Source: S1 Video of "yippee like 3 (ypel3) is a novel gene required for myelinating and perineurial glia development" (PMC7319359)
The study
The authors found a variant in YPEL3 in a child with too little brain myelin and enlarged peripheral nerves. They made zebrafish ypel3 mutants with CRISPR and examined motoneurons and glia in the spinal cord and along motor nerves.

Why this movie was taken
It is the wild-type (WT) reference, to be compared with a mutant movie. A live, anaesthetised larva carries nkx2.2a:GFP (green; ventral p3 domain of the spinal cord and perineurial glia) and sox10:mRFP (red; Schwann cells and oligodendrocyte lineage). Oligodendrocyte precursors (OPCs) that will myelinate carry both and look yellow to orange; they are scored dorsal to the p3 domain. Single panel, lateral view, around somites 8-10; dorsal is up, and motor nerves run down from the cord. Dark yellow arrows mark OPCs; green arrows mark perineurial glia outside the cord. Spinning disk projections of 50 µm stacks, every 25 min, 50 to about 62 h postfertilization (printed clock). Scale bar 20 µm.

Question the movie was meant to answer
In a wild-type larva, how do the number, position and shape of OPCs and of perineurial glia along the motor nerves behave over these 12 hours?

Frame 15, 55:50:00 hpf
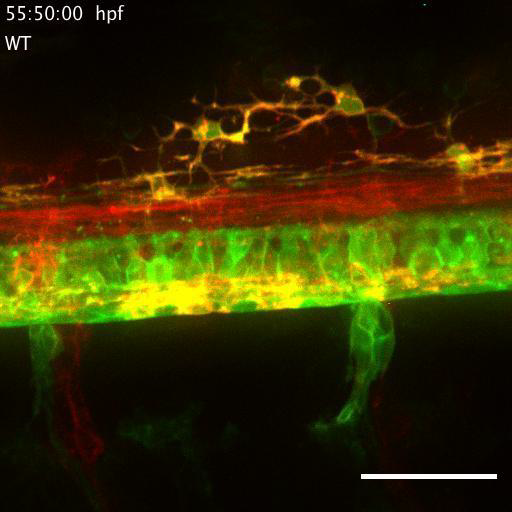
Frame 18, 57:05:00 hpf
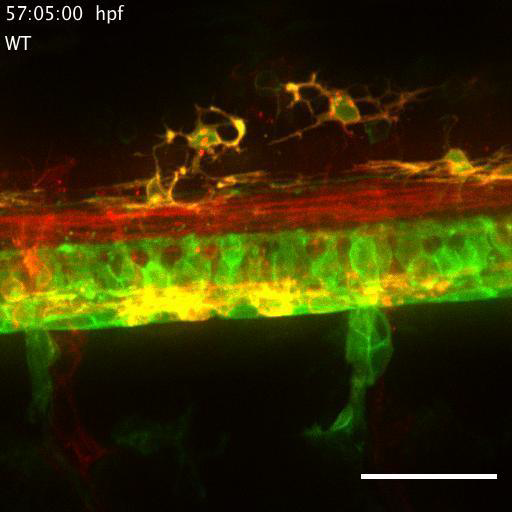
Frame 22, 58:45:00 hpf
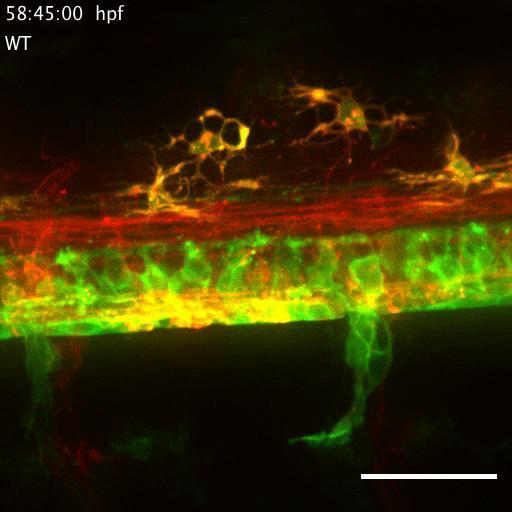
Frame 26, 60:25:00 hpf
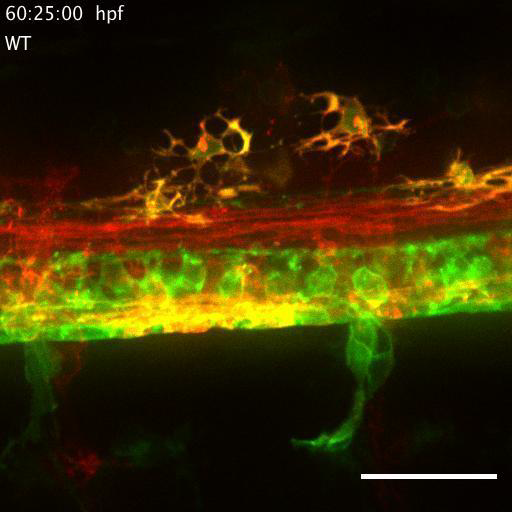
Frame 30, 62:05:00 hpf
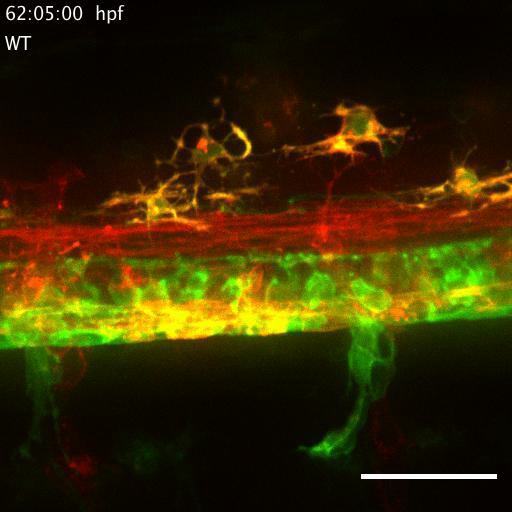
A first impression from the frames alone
An mRFP-rich, GFP-poor swelling appears to shift from the p3 border into the axon tract behind a forked dorsal process. Seen: an mRFP-rich spot lies at the p3/tract border at 60:00-60:25, enlarges at 60:50, and lies within the tract by 61:15-62:05. A thin forked process above it brightens and reaches toward the dorsal OPC. A faint process was already in this area at 58:45. Inference: this could be a sox10-positive, nkx2.2a-low OPC translocating dorsally behind a leading process, the only candidate for a new cell entering the dorsal cord. It would be missed by scoring double-positive cells only. A sox10-expressing neuron extending a neurite, or a growth cone, is the main alternative.

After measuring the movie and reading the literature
Red-only cell brightens beside the spinal axon tract
In one normal zebrafish larva, one structure carrying only the red (sox10) label brightens at the lower edge of a spinal axon tract beneath a forked process that was already there; nearly half or more of its apparent upward move is the green domain sinking past it, and the movie cannot say whether it is a glial precursor, a neuron, or part of a sensory ganglion beside the cord.

The tests that would decide this case, depth and cell identity, cannot be run on a projected two-colour movie. What follows is one event in one wild-type larva.

The first reader saw a red, GFP-poor swelling move from the p3 border into the axon tract behind a forked process. Part of this holds. A red-only body at the dorsal edge of p3 brightens about 3.6-fold between 57:55 and 62:05, and the tract just above it gains more red than any of 70 windows along the cord. Its green-to-red excess is 0.00-0.09 late on, against 0.56-0.68 in five OPC regions.

The motion is weaker than it looked. The p3 domain thins, so its border sinks past the body. The red centroid shifts 1.9 µm against that border, but 1.1 µm against a tract dot and 0.8 µm against the ventral cord edge. The ventral part remains at the border while a dorsal lobe appears. The process is not a new leading process: it is present at 55:00 and in fainter form later. Red may also be enclosing an unlabelled soma.

In the mutant movie OPCs visibly leave p3, and the two leading processes measured carry GFP (0.26-0.44). One round GFP-poor cell there persists for 12 hours, so a red-only cell need not be an OPC.

Identity is open. Red-only columns stand at 2 of 2 nerve levels in the wild-type movie; the other has a fan-like top and stays put for over 7 hours. Figs 4A and 5E show similar unmarked columns above successive nerves. Published sox10-reporter movies show DRG neurons and glia beside the cord sending processes dorsally at this stage, and p3 texture is unbroken beneath the body. I put this first, at about 45%. Against it, both columns brighten during the movie instead of being bright from 50 hpf, the body lies 6 µm to one side of the nerve, and its fork is nearer than the published entry zone. An nkx2.2a-low OPC (about 25%) and an mRFP neuron (15-20%) remain.

The paper does not report the event. It counts double-positive cells and finds them constant in wild type, which this does not contradict. Sensory outgrowth, dorsal OPC migration and nkx2.2a-negative oligodendrocyte-lineage cells are all in print. The original z-stack would settle depth.

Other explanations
1. nkx2.2a-low OPC starting dorsal migration, about 25%. For: dorsal process, place at the p3/pMN edge, rising mRFP, residual 0.8-1.1 µm dorsal shift; OPC migration peaks from about 55 hpf and some sox10+ cells are nkx2.2a:gfp-negative in print. Against: the process precedes the bright body by 3-5 h; the ventral part never leaves the border; the other red-only column does not leave p3 in over 7 h; the two leading processes measured in the mutant (5 measurements) were GFP-positive, G/R 0.26-0.44. That last point does not exclude an nkx2.2a-low OPC, which is GFP-poor by definition.
2. mRFP neuron inside the cord with a dorsal neurite, 15-20%. For: the tract is full of mRFP-only axons; 1 mutant cell is round, GFP-poor (G/R -0.01 to 0.08 in its body) and persists for 12 h. Against: no neuronal marker.
3. MEP-glia progenitor switching on sox10 in ventral cord near 56 hpf, about 7%. For: published timing and place. Against: those cells exit ventrally.
4. Separate objects at different depths or focus change, 5-10%, overlapping with the DRG reading. For: hazy objects appear nearby in frames 25-28. Against: most windows along the cord lose red while this one gains, so it is not global gain or bleaching.

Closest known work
Nearest for the leading reading: PMC5397050 (opened in passages). DRG pioneer axons extend dorsally and enter at the dorsolateral fasciculus at 50-72 hpf, with sox10+ glia following. Same stage, label class and dorsal course; differs in having a neuronal marker and resolved depth.
- PMC6362287 (opened in passages): one DRG neuron with about 3 sox10+ glia, anterior axons entered by 56 hpf and bifurcated; uses Tg(sox10:mrfp). No p3 reporter.
- PMC9207214 (opened in passages), nearest for the OPC reading: sox10+ OPCs go from ventral cord to sensory axons at 48-72 hpf; nkx2.2a:gfp marked 50% of these cells, olig2:dsred all. Differs in following whole migrations.
- PMC8473979 (opened in passages): dorsal OPC migration from about 55 hpf with olig2:egfp; no nkx2.2a split.
- PMC4181976 (opened in passages): sox10+ MEP glia arise in ventral cord near 56 hpf, but exit ventrally.
- PMC9530849 (opened in passages): nkx2.2a/sox10-low primitive OPCs by sequencing; no live imaging of this event.
Left as new: only that one unidentified red-only object brightens in this movie. No new biology is shown.

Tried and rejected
- Global gain, bleaching or p3 bleed-through: rejected; most windows lose red and green excess is near zero.
- Duplicated frames: none, frame differences 5-10 grey levels.
- First centroid tracking (dominant blob) was noisy and showed a net shift of only about -4 px against the ventral edge from frame 20 to 30; the centroid of a check gave -5.7 px (frame means). Both count against a large translocation.
- Test of the DRG prediction that columns are bright from 50 hpf: came out against it, since both columns brighten; the left rises early and plateaus by about frame 12.
- Process ratios at frames 19-23 (-0.25 to 0.32) are unreliable, being weak or contaminated by an OPC process. Left fan ratios in frames 1-4 (0.17-0.39) also run against a red-only fan; the window then includes large drift and possibly a double-positive cell.
- Mutant as an 'absent' control: not valid, because genotype and timing differ.
- Literature searches for sox10:mRFP spinal interneurons gave no direct match.

